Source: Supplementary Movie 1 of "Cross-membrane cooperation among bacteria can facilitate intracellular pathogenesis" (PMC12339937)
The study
The authors infect cultured human corneal epithelial cells (hTCEpi) with P. aeruginosa, kill the bacteria remaining outside, and follow those inside by time-lapse imaging. Earlier work had found intracellular bacteria both in vacuoles and in the cytoplasm; the study asks how these two locations are established.

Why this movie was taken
It compares two invasion times, meaning how long bacteria were left with the cells before amikacin, an antibiotic that does not enter cells, was added. Left panel: 3 h; right panel: 1 h. Both use wild-type PAO1 at 10 bacteria per cell. Green is GFP made by the bacteria from a plasmid switched on with arabinose after the antibiotic was added, so it reports living intracellular bacteria. Gray is Hoechst, marking cell nuclei; cell outlines and vacuole membranes are not labelled. Widefield, ×40 objective. Filming starts 4 h post-infection; frame interval and end time are not stated. Scale bars 50 µm.

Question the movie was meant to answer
How do the amount, shape and distribution of intracellular bacteria change over time, and does this depend on invasion time?

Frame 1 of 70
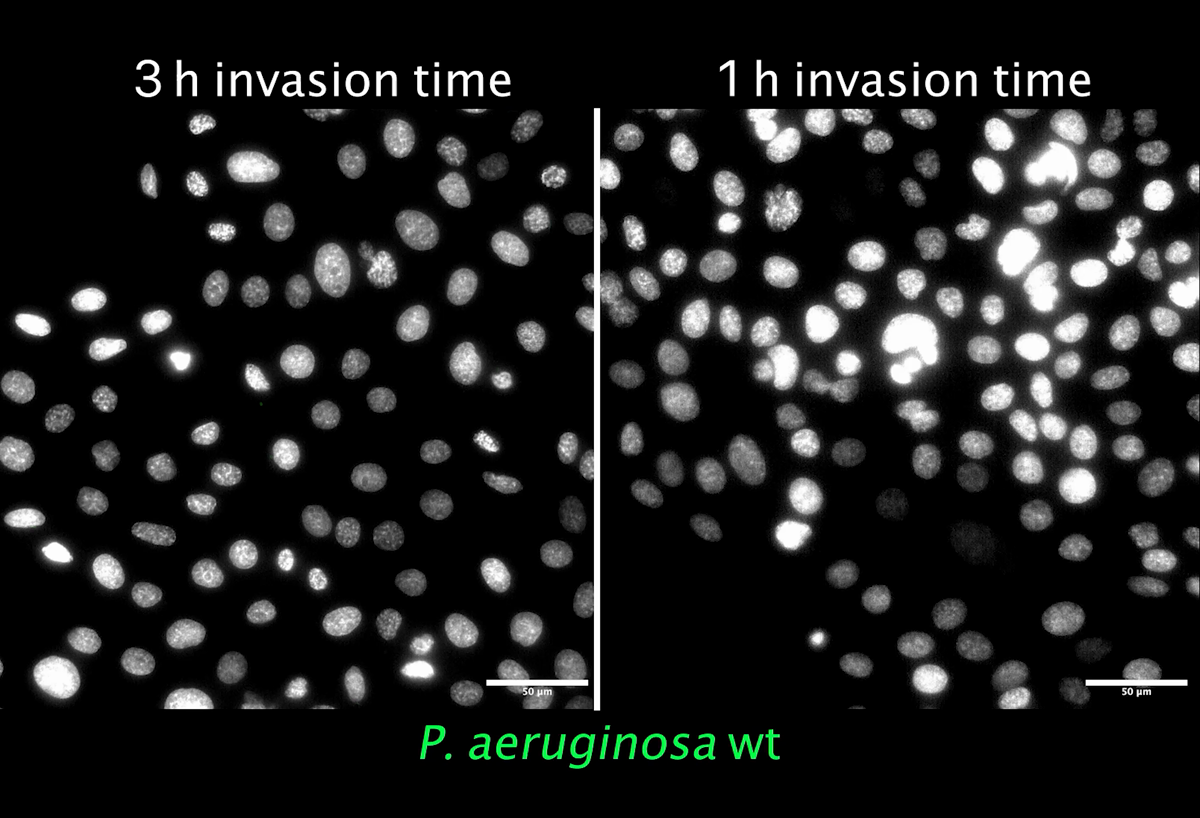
Human corneal epithelial cells normally keep microbes outside, but *P. aeruginosa* can enter them. Work on this pathogen shows that an internalised bacterium may stay in a membrane-bound vacuole or reach the cytoplasm, where its type III secretion system, which injects toxins such as ExoS into the host, helps it survive and multiply. Amikacin kills bacteria left outside, so the survivors to be followed are inside cells, and arabinose makes the live ones produce GFP. The comparison asks whether 3 h rather than 1 h of entry time changes how many bacteria persist, and whether they spread through cells or stay confined.

At 4 h post-infection, bacterial GFP is almost absent: the 1 h population shows none, and the 3 h population only a few barely detectable specks, the clearest near a small, elongated nucleus. This does not mean the other cells are uninfected: arabinose must reach the bacteria, and GFP must then be made and fold, so more intracellular bacteria are probably present but still dark. Most host cells retain smooth, oval nuclei with speckled chromatin, so most are probably still viable. A few nuclei in both conditions are small and intensely Hoechst-bright, suggesting condensed chromatin in dying cells. The 1 h field is more crowded and includes very bright, lobed or clustered nuclei, possibly piled-up or dying cells; these starting differences are not necessarily caused by invasion time.

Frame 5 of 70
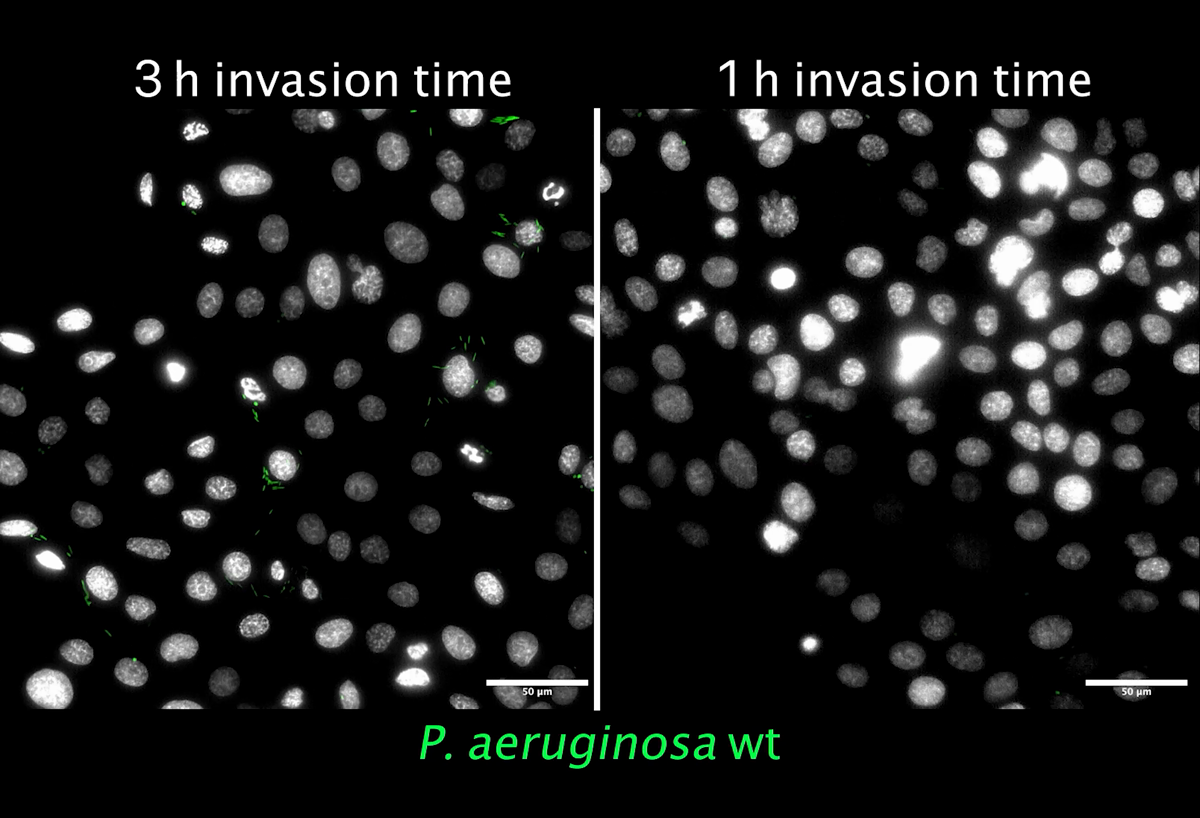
Live intracellular bacteria now reveal themselves, mainly after 3 h invasion, where a minority of host cells contain GFP-positive rods while most neighbours stay dark. The 1 h population shows only a few faint specks, so longer exposure probably let more bacteria enter, or let more reach a site where they can grow. GFP induction and replication both raise the signal, so this rise alone does not measure growth.

In several 3 h cells, separate rods lie at varied angles around the nucleus, as expected for bacteria loose in the cytoplasm. A few compact, round spots could instead be bacteria held in vacuoles, but no membrane marker confirms either.

The small, elongated nucleus near the clearest starting speck now has several bacteria beside it and has gone from speckled to coarsely clumped chromatin, suggesting host-cell damage. Yet nuclei without visible GFP also condense, including in the 1 h field, so bacterial load is not the only possible cause.

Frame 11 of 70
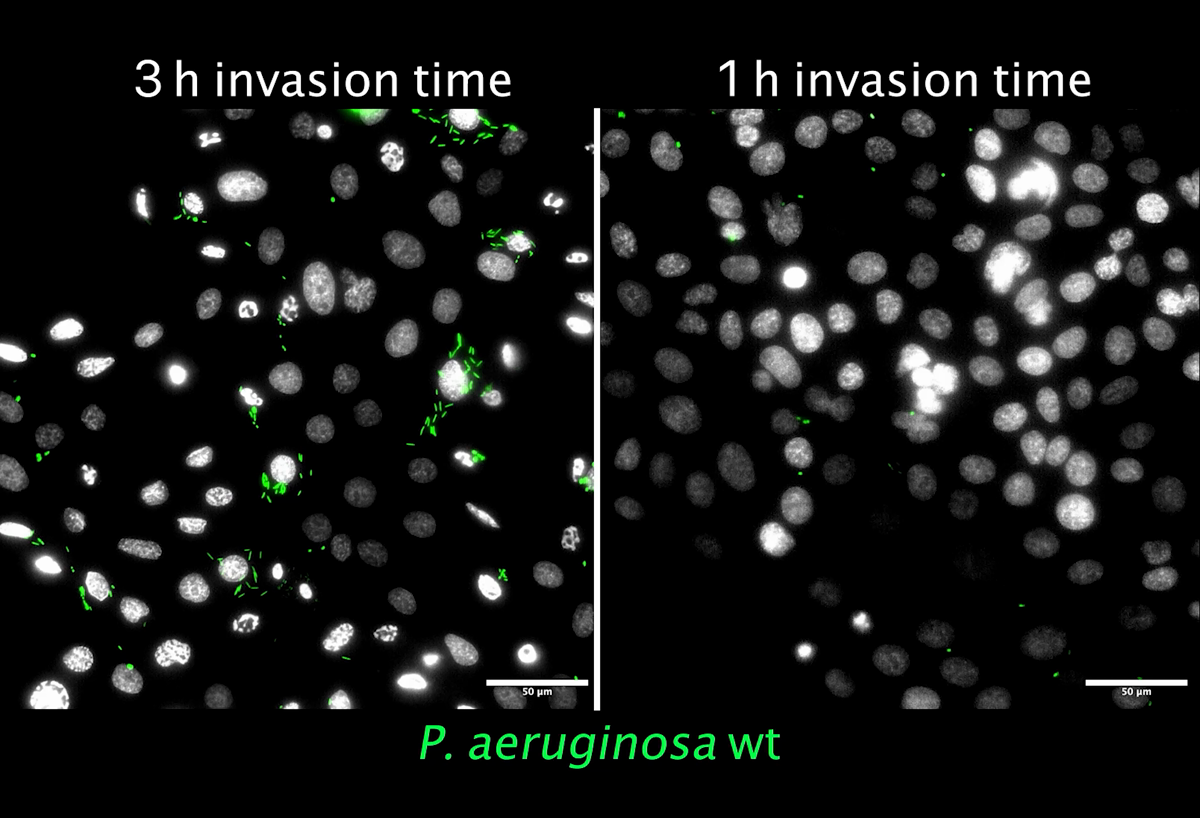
Live bacteria are gaining ground inside host cells after 3 h invasion, mostly within cells already infected. Around one round, still-smooth nucleus, scattered GFP-positive rods have become a dense swarm extending to both sides of it. The rising number of separate rods supports replication, although brighter GFP also reveals bacteria that were too dim before. Newly positive cells could reflect late induction as readily as spread.

The 1 h population gains only isolated rods and specks. One compact GFP focus brightens beside a small nucleus, which is compatible with vacuolar confinement but could equally be a tight cluster.

Host damage is advancing faster after 3 h: many speckled nuclei now have coarse chromatin clumps, often without visible GFP nearby. Toxin exposure during the longer invasion, undetected bacteria or imaging stress could contribute. In the 3 h field, bright, condensed chromatin is more common in nuclei next to GFP (about two thirds) than in the rest (about two fifths), so bacteria probably contribute to death without being its only cause. Nor is a large load immediately fatal: the most heavily colonised cell keeps a round nucleus, probably preserving a replication niche. A GFP-negative nucleus also condenses in the 1 h field.

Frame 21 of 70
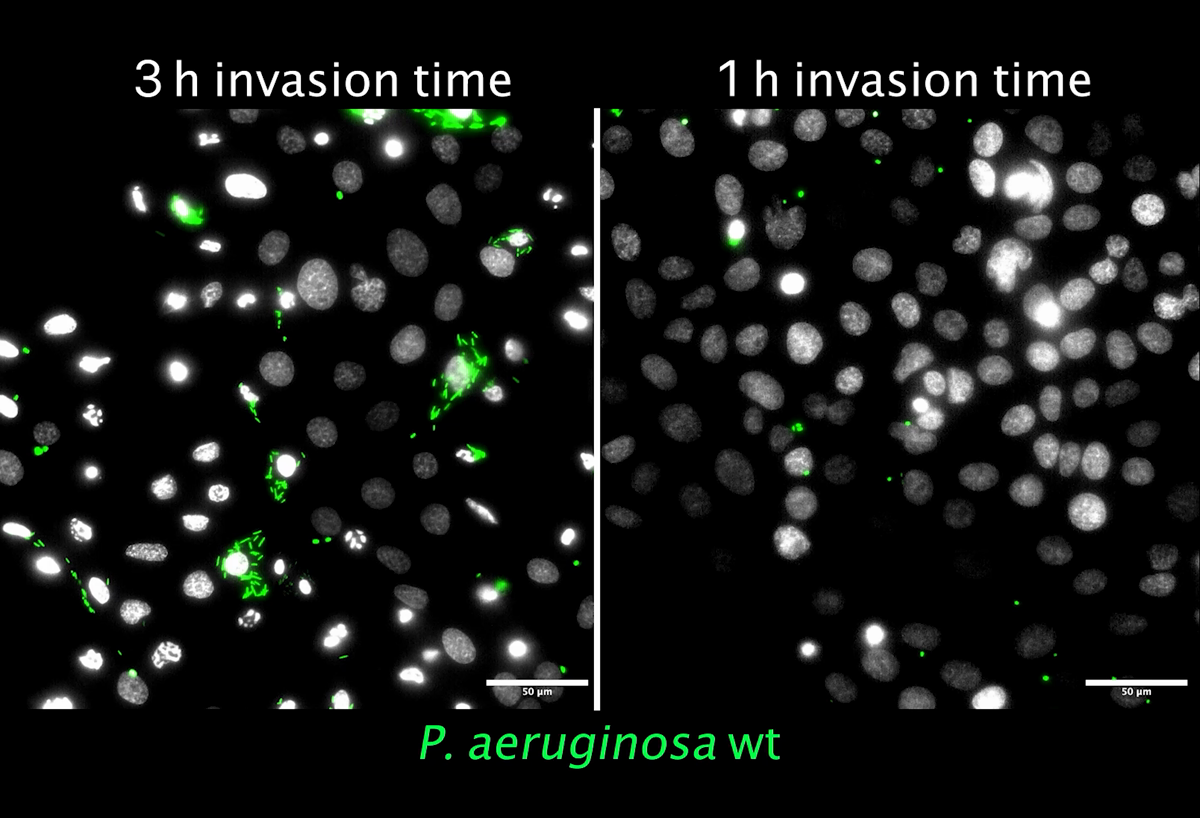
Two patterns of intracellular life are separating. After 3 h invasion, *P. aeruginosa* keeps multiplying within individual host cells: around one nucleus in the lower part of the field, a loose scatter of rods becomes a crowded swarm covering about seven times the area, still spread at varied angles as expected in cytoplasm. Neighbours mostly stay dark, so growth within infected cells outweighs visible spread between them.

Colonised hosts are now failing. The largest swarm stops expanding once its nucleus has shrunk, dimmed and lost its speckles, which suggests that cytoplasmic growth depends on an intact host. Several other colonised 3 h cells now have small, uniformly bright nuclei, and one colony collapses around its condensed nucleus late in the interval, probably as the dying cell shrinks. GFP-negative nuclei condense too.

After 1 h, bacteria stay few, with about a tenth of the 3 h GFP area, but those present grow: their area nearly triples without more foci appearing. A pair of short rods has become a tight group of rounded foci, and another rod is now a bright, round spot. This strengthens the case for vacuolar confinement, although rounding of stressed bacteria could look similar. The nucleus beside the largest focus condenses abruptly near the end, so a small visible load does not guarantee survival.

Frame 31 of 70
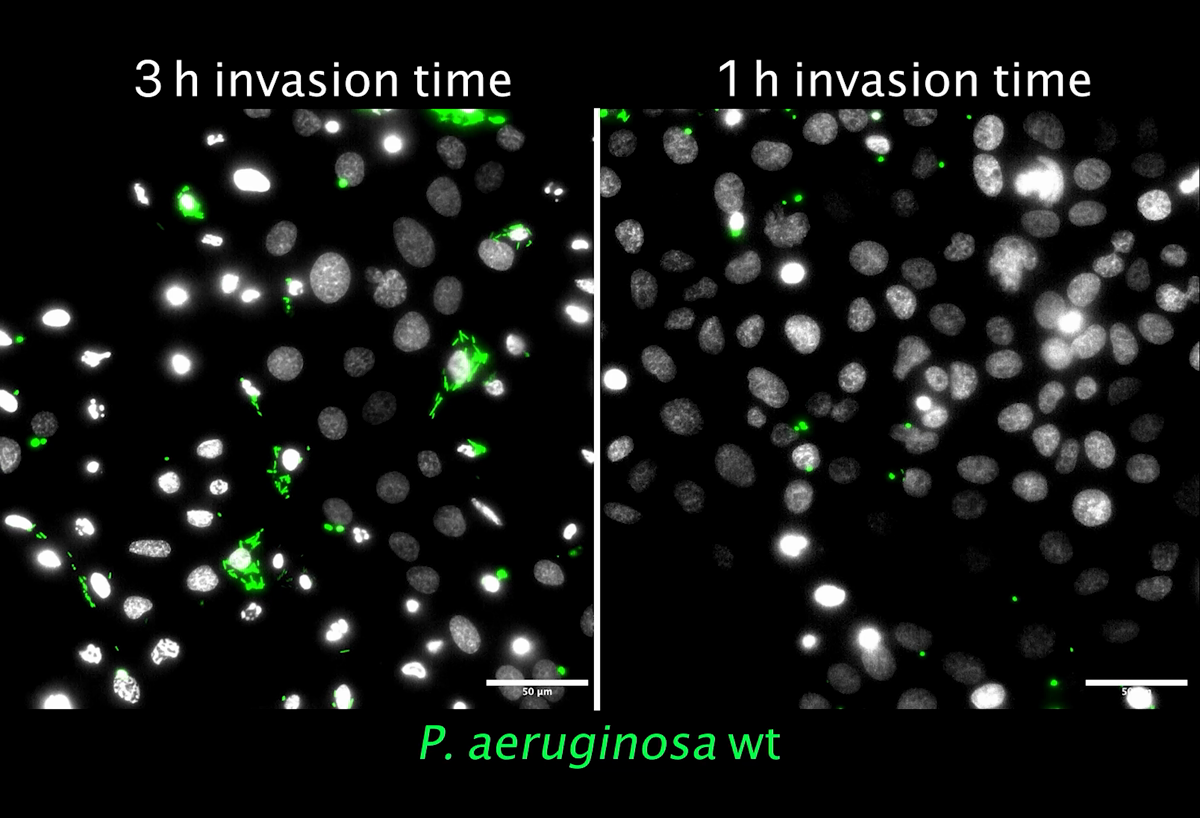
The cytoplasm-like populations stop expanding after 3 h invasion, and total GFP area there stays flat. The two largest swarms no longer spread outward: in the lower one especially, rods draw in around the host nucleus and pack more tightly, probably because the dying cell shrinks. Earlier work with these cells found that rods survive only while the host membrane is intact, because a leaky host admits amikacin (PMC8853526); that could explain the halt, but no membrane dye tests it here. The lower colony's condensed nucleus turns slightly dimmer and mottled, through chromatin change or a small focus shift.

Round foci behave differently. Several sets beside smooth, speckled nuclei grow larger and brighter without releasing rods into the cell. This fits bacteria multiplying or accumulating GFP inside vacuoles; mutants confined to vacuoles form similar brightening spots (PMC9765609). Confinement does not spare every host: beside one focus near the lower edge of the field, a smooth nucleus turns coarsely clumped at the end.

After 1 h, the GFP area grows by about a third while the 3 h total stalls, but host death is catching up. Several nuclei condense one after another, each abruptly; one lies beside a single small focus and another has no visible bacteria nearby. Undetected bacteria, earlier toxin exposure or imaging stress could explain such deaths.

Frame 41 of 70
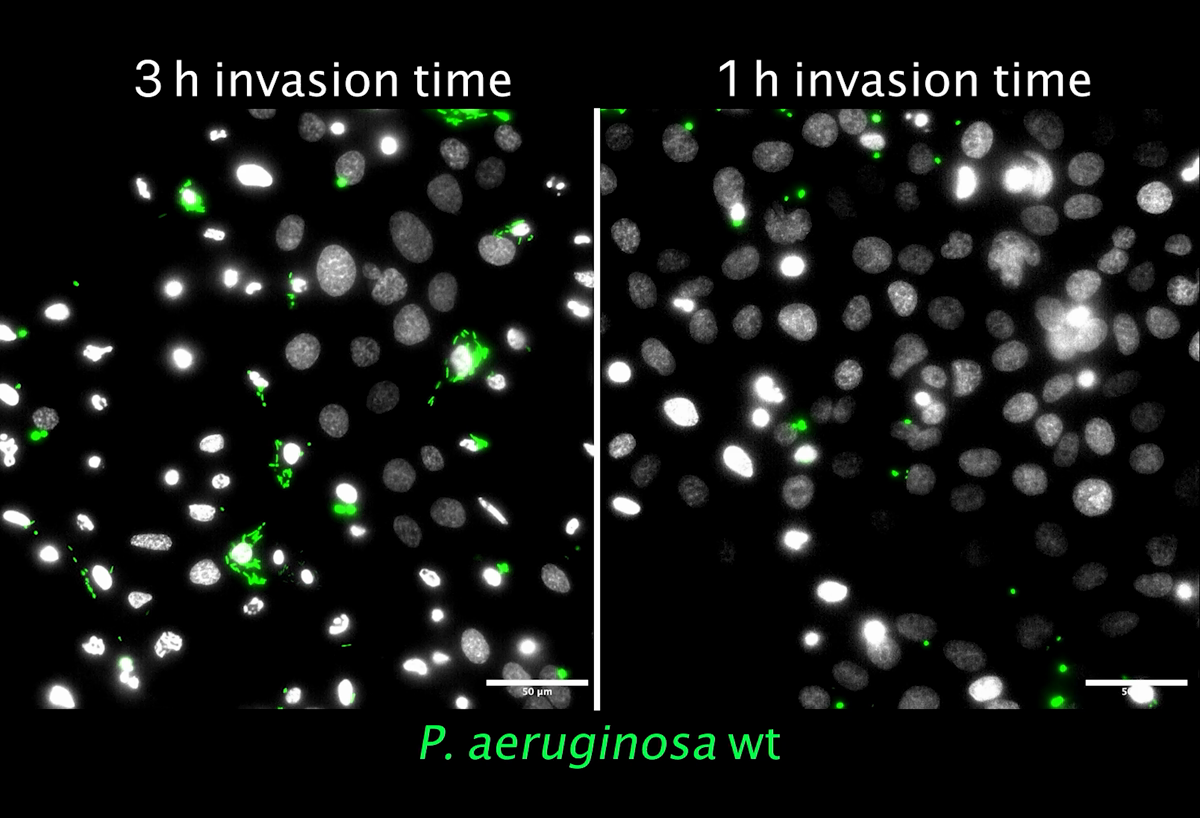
Host death now overtakes bacterial growth as the main change, most clearly after 1 h invasion. Five neighbouring nuclei without visible GFP turn intensely Hoechst-bright within two or three successive time points, while the cell with a tight group of foci beside them keeps a dim, speckled nucleus. Such clustered timing suggests a shared local trigger, perhaps undetected bacteria, earlier toxin exposure or signals from a damaged neighbour; in earlier work, however, transferred medium from infected cells did not speed death (PMC10597407). The sudden brightening may combine chromatin compaction with extra dye entering through a failing membrane. Shortly afterwards, a nearby nucleus with a small focus also condenses.

After 3 h, two hosts of round foci die. Beside one, in mid-field, the foci roughly double in GFP while the nucleus is still speckled, then the nucleus condenses between one time point and the next. The other nucleus, already clumped, collapses into separate bright bodies. No rods visibly disperse from either, so apparent vacuolar confinement does not guarantee host survival, nor does death promptly release the bacteria. Vacuole-restricted mutants likewise kill corneal cells (PMC10597407). Other focus-bearing hosts remain intact. The large rod swarms lose a little area, consistent with growth having ended in dying cells.

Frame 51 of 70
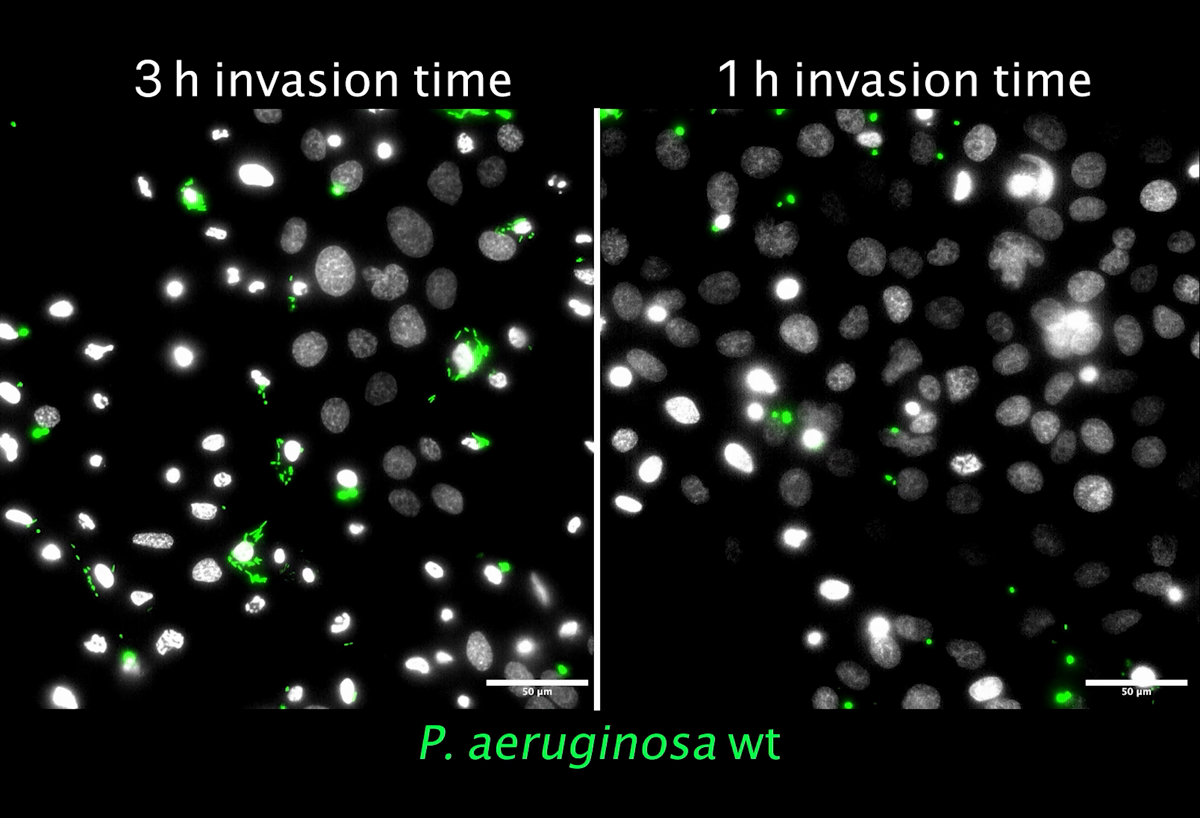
Bacterial fate now follows host fate, while host cells keep dying. After 3 h invasion, the rod swarms still surround shrunken or condensed nuclei but each large one loses about 15% of its area, and rods trailing from one reduce to a small remnant, through GFP loss, movement or detachment. The foci beside the recently dead mid-field host stay compact but no longer brighten. Near the lower edge, the broken nucleus of an earlier casualty blurs and fades and its focus turns diffuse, probably as the dead cell lifts from the layer. By contrast, a focus-bearing host near the top of the field keeps a speckled nucleus while its focus enlarges.

After 1 h, the tight group becomes larger, rounded foci, gaining about 40% in GFP without scattering rods, and its host nucleus stays dim. This fits growth within vacuoles of a living cell, although GFP accumulation and some blur could contribute. A focus beside a long-condensed nucleus becomes smaller instead. Late in the interval, one GFP-negative nucleus condenses and another, already coarsening, forms bright chromatin clumps. They lie well apart, so the earlier idea of a local trigger cannot explain every death.

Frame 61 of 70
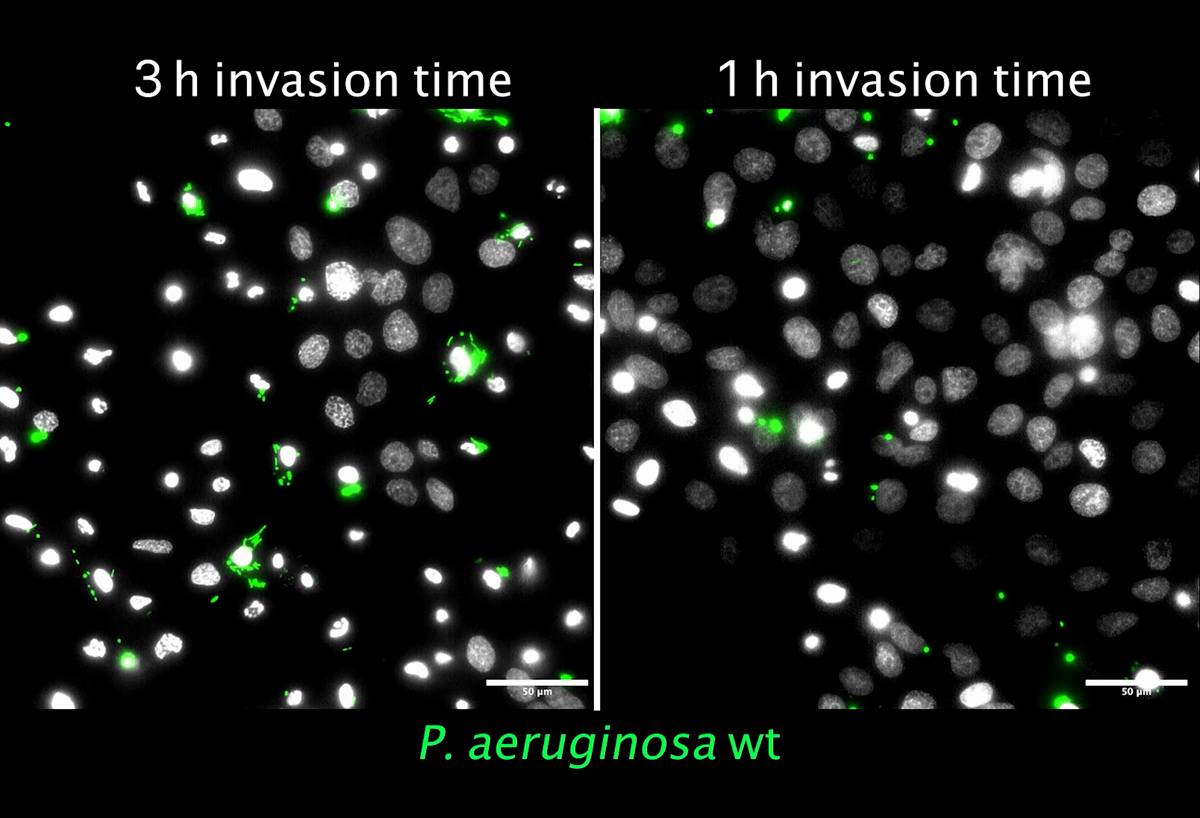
Host nuclei are now dying in visible steps. In the 1 h population, a dim nucleus near the tight group of foci turns coarse, rearranges into a hollow ring, then collapses into two bright bodies. In other cells, chromatin condensing at the nuclear rim before fragmentation is typical of apoptosis, so this host probably dies by a regulated programme; corneal cells can also meet intracellular *P. aeruginosa* with caspase-4-dependent lytic death (PMC10597407), and no caspase or membrane marker separates the two. The nucleus that was already clumped also becomes bright, compact bodies, and another shrinks before condensing. None holds obvious GFP.

After 3 h, a large, previously smooth nucleus becomes bright and coarsely clumped late in the interval, and another smaller one coarsens. The rod swarms change little in extent, whereas the focus near the top enlarges beside a host nucleus that is itself becoming coarser, perhaps an early sign of damage.

After 1 h, the tight foci enlarge by about half without dispersing, though part of this is blur, and a bright bacterial mass of unresolved form appears at the field edge. A faint rod-like signal appears over one intact nucleus at the end, possibly a late-detected cytoplasmic bacterium, but one sighting cannot establish new growth or spread.

